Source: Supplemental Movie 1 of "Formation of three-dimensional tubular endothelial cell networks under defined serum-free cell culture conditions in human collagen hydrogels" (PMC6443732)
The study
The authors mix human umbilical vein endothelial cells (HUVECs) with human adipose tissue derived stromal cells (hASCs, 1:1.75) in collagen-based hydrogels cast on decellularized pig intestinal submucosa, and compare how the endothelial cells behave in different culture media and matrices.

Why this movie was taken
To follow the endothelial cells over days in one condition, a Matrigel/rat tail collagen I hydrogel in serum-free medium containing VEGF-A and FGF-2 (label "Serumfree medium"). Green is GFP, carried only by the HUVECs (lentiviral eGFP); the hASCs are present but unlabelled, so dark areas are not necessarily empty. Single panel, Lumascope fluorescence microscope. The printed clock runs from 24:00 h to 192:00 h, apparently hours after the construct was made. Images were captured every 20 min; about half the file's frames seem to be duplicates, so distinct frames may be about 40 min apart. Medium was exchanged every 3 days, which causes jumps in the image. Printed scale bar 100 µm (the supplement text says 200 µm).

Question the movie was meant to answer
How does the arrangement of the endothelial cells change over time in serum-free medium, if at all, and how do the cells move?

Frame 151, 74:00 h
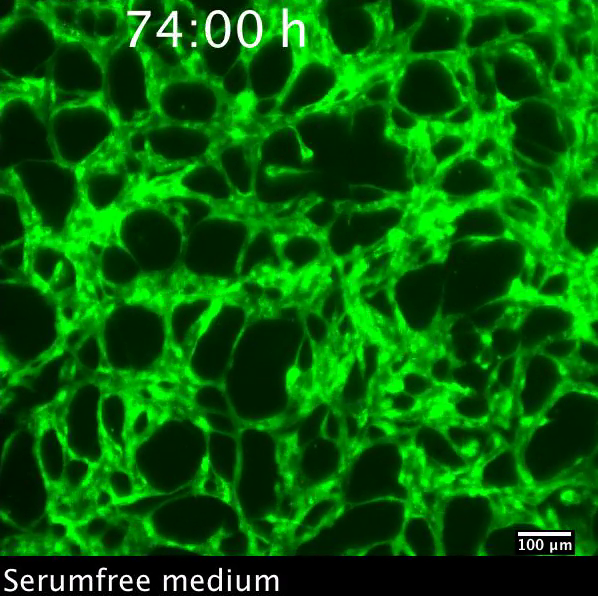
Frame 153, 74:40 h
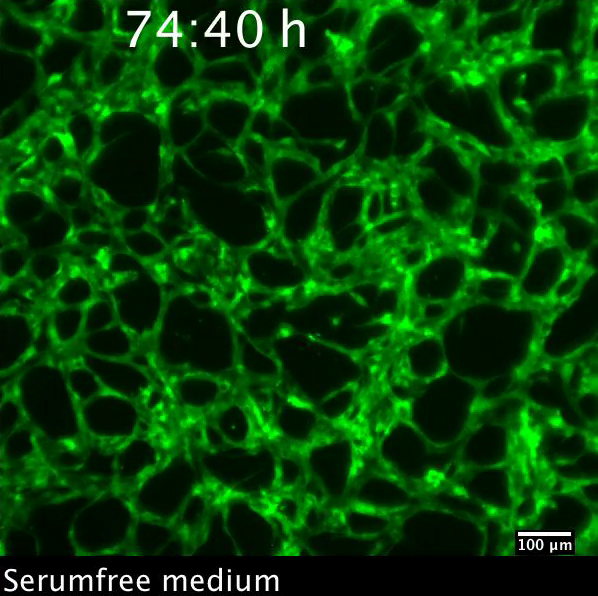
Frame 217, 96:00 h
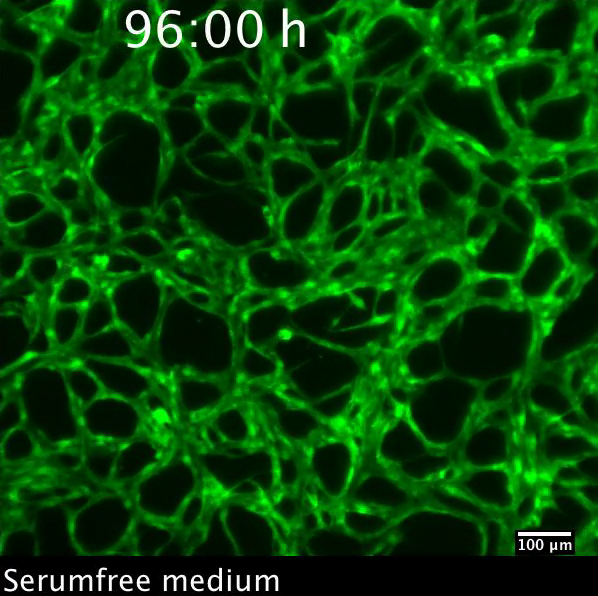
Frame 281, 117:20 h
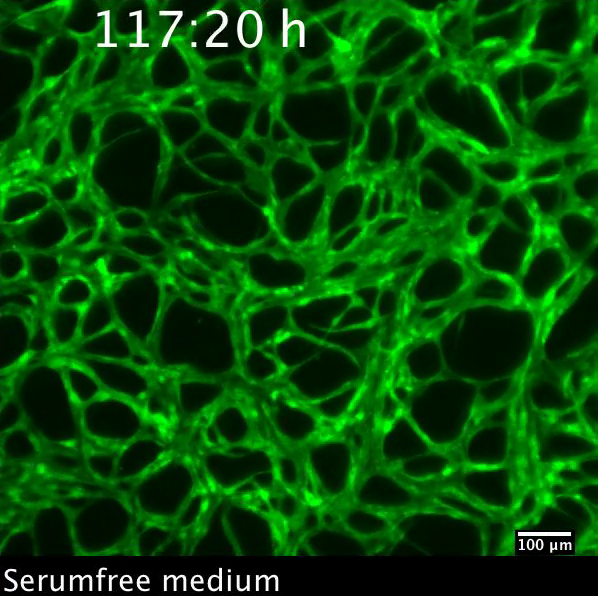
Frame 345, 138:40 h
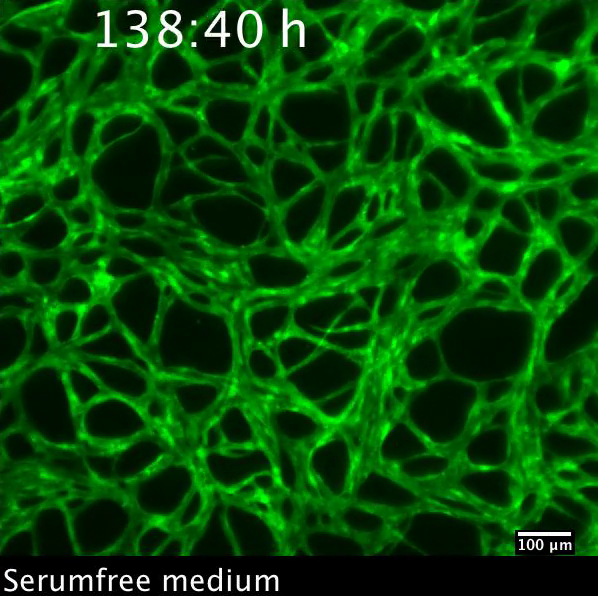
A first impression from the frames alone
A comb of short, nearly parallel, evenly spaced struts that lasts for more than two days. Seen: a row of about three to five short parallel HUVEC struts bridges two bands from 74:40 h. It stays recognisable through about 130-139 h, with fewer and more merged struts by 144 h. Spacing looks like roughly 25-30 µm by eye with the printed bar (double if the supplement's bar is right). Most of the mesh has rounded loops, so an ordered palisade is unusual, and the notes do not mention it. Inference: the struts may follow aligned collagen bundles pulled taut between the two bands, or aligned hASCs, or be remnants of a sheet that split into slits under one-directional stretch. Slow loss of struts would then be neighbouring ones zipping together.

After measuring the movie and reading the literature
A stable comb of cell struts, but ordinary
One small comb of parallel blood-vessel-cell struts really does hold its place for almost three days, but its spacing is no more regular than elsewhere and a randomly drawn mesh contains as many such combs.

What cannot be tested comes first. The movie shows only endothelial GFP in one plane, so neither collagen nor stromal alignment nor tension can be examined. The comb is already present when its field first appears, and the field before the medium change could not be matched to it. Its origin is therefore unknown.

The comb itself is real. Four struts stand side by side in 14 of 14 time windows, and over seventy hours their centres vary by less than one pixel and end within 1.3 pixels of where they started, in a field that drifts by at most 0.4 pixel. The authors already describe the network as stable and stationary, with cells moving along cords, so this immobility is expected.

What made it interesting does not hold. Its gaps, about 15, 13 and 22 pixels, are uneven. A scan over all positions and directions finds three to ten sites with at least four parallel struts in each of ten time points; the comb is found in six of six frames of its period, so the scan sees what it should. By typical regularity the comb ranks ninth of ten sites at one time and tied sixth of nine at another. Random Voronoi meshes with the same brightness values contain as many such sites: 6-10 in nine of nine surrogates, against 10, 9 and 6 in the real frames. A different null, phase-randomised images, gives even more. In neither is the real mesh more ordered than chance. Similar side-by-side cords can be seen in the paper's figures.

Zipping is not supported either. Three struts do not approach one another; the third shifts 1.3 pixels toward the second late, and the slit between them narrows then. The third slit brightens mainly between frames 233 and 273, but only partly, and overlap by another layer is possible in a network about 75 µm high.

Loss of one small slit is ordinary here. Of gaps under 150 square pixels, 29 of 53 disappear in 42 hours from frame 165, 18 of 50 from frame 230 and 10 of 55 in the later field; of larger gaps 4 of 111, 0 of 120 and 0 of 125. New small gaps also appear, and the total does not fall. This is turnover, not simplification, and corrects my own first reading. Pore enlargement in fibre matrices and coalescing capillaries are related but differ.

I commit to ordinary local order in a stationary mesh, at about 80%. Guidance by fibres or stromal cells stays open but has no excess order to explain.

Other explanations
(1) Taut collagen bundles or aligned hASCs guide the struts (about 15%, untested). For: traction bundles matrix between HUVECs (PMC6327038); alpha-SMA cells align with cords at day 14 (Fig. 2g). Against: parallel sites do not exceed a random mesh, so there is no excess order to explain, although guidance of single cords is not excluded.
(2) Sheet split into slits by stretch (about 5%, untested for origin). The comb is already open when the field first appears, and the earlier field could not be matched (best correlation 0.36 against 0.94-0.97 in controls). No new slit was seen to open in it.
(3) Struts zipping together: not seen in 3 of 4 struts; strut 3 alone shifts 1.3 px toward strut 2 late, and slit 2 narrows after about frame 335, so a late small approach of that pair is possible.
(4) Artefact: existence is not due to drift or saturation. Slit 3 filling may be another layer overlying it (single focal plane, network about 75 µm high); its partial filling fits that as well as closure.

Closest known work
Nearest: the source paper's own statement of a stationary network (PMC6443732, opened, passages); what is left is only the measured strut stability and the local turnover of small gaps.
PMC6327038 (opened, passages): HUVEC traction bundles fibres; pores between fibres become larger and fewer. Differs: 24 h, no co-culture, matrix pores; here the gap number does not fall.
PMC8669669 (opened, passages): tissue islands between parallel chick capillaries vanish. Differs: perfused, vessels coalesce; here struts do not converge.
PMC10706262 (opened, passages): zebrafish plexus; without flow all meshes and pillars shrink. Differs: in vivo; here larger gaps persist.
PMC11767722 (opened, passages): long-term perfused HUVEC network with pruning. Differs: perfused lumens.
PMC7559300 (opened, passages): Matrigel/rCOL and hCOL composites; no parallel struts or time-lapse found.

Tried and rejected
My first draft said the mesh is thinned by losing its smallest gaps; rejected, because the total gap number does not fall (164 to 182, 170 to 178, 180 to 180), and the same size dependence appears at thresholds 0.65-0.9 with losses of 22 of 52 to 28 of 68 in the second field. Lost gaps do fill: 22 of 29 and 8 of 10 reach >=0.9 of rim brightness, but the comb's slit 3 by its darkest column does not. Paired-slit detector too strict, missed the comb in some frames; random-transect sampling too sparse; both replaced by the dense scan. Minimum CV per site is biased low by selection; replaced by the median per site. Strict-overlap survival confounded by shifts; repeated with 3 px tolerance and a 1 h control at 0.98-1.00. Registration across medium changes at 74 h and 145 h failed. Movement along struts not quantified. No exact duplicate frames in this decoding.

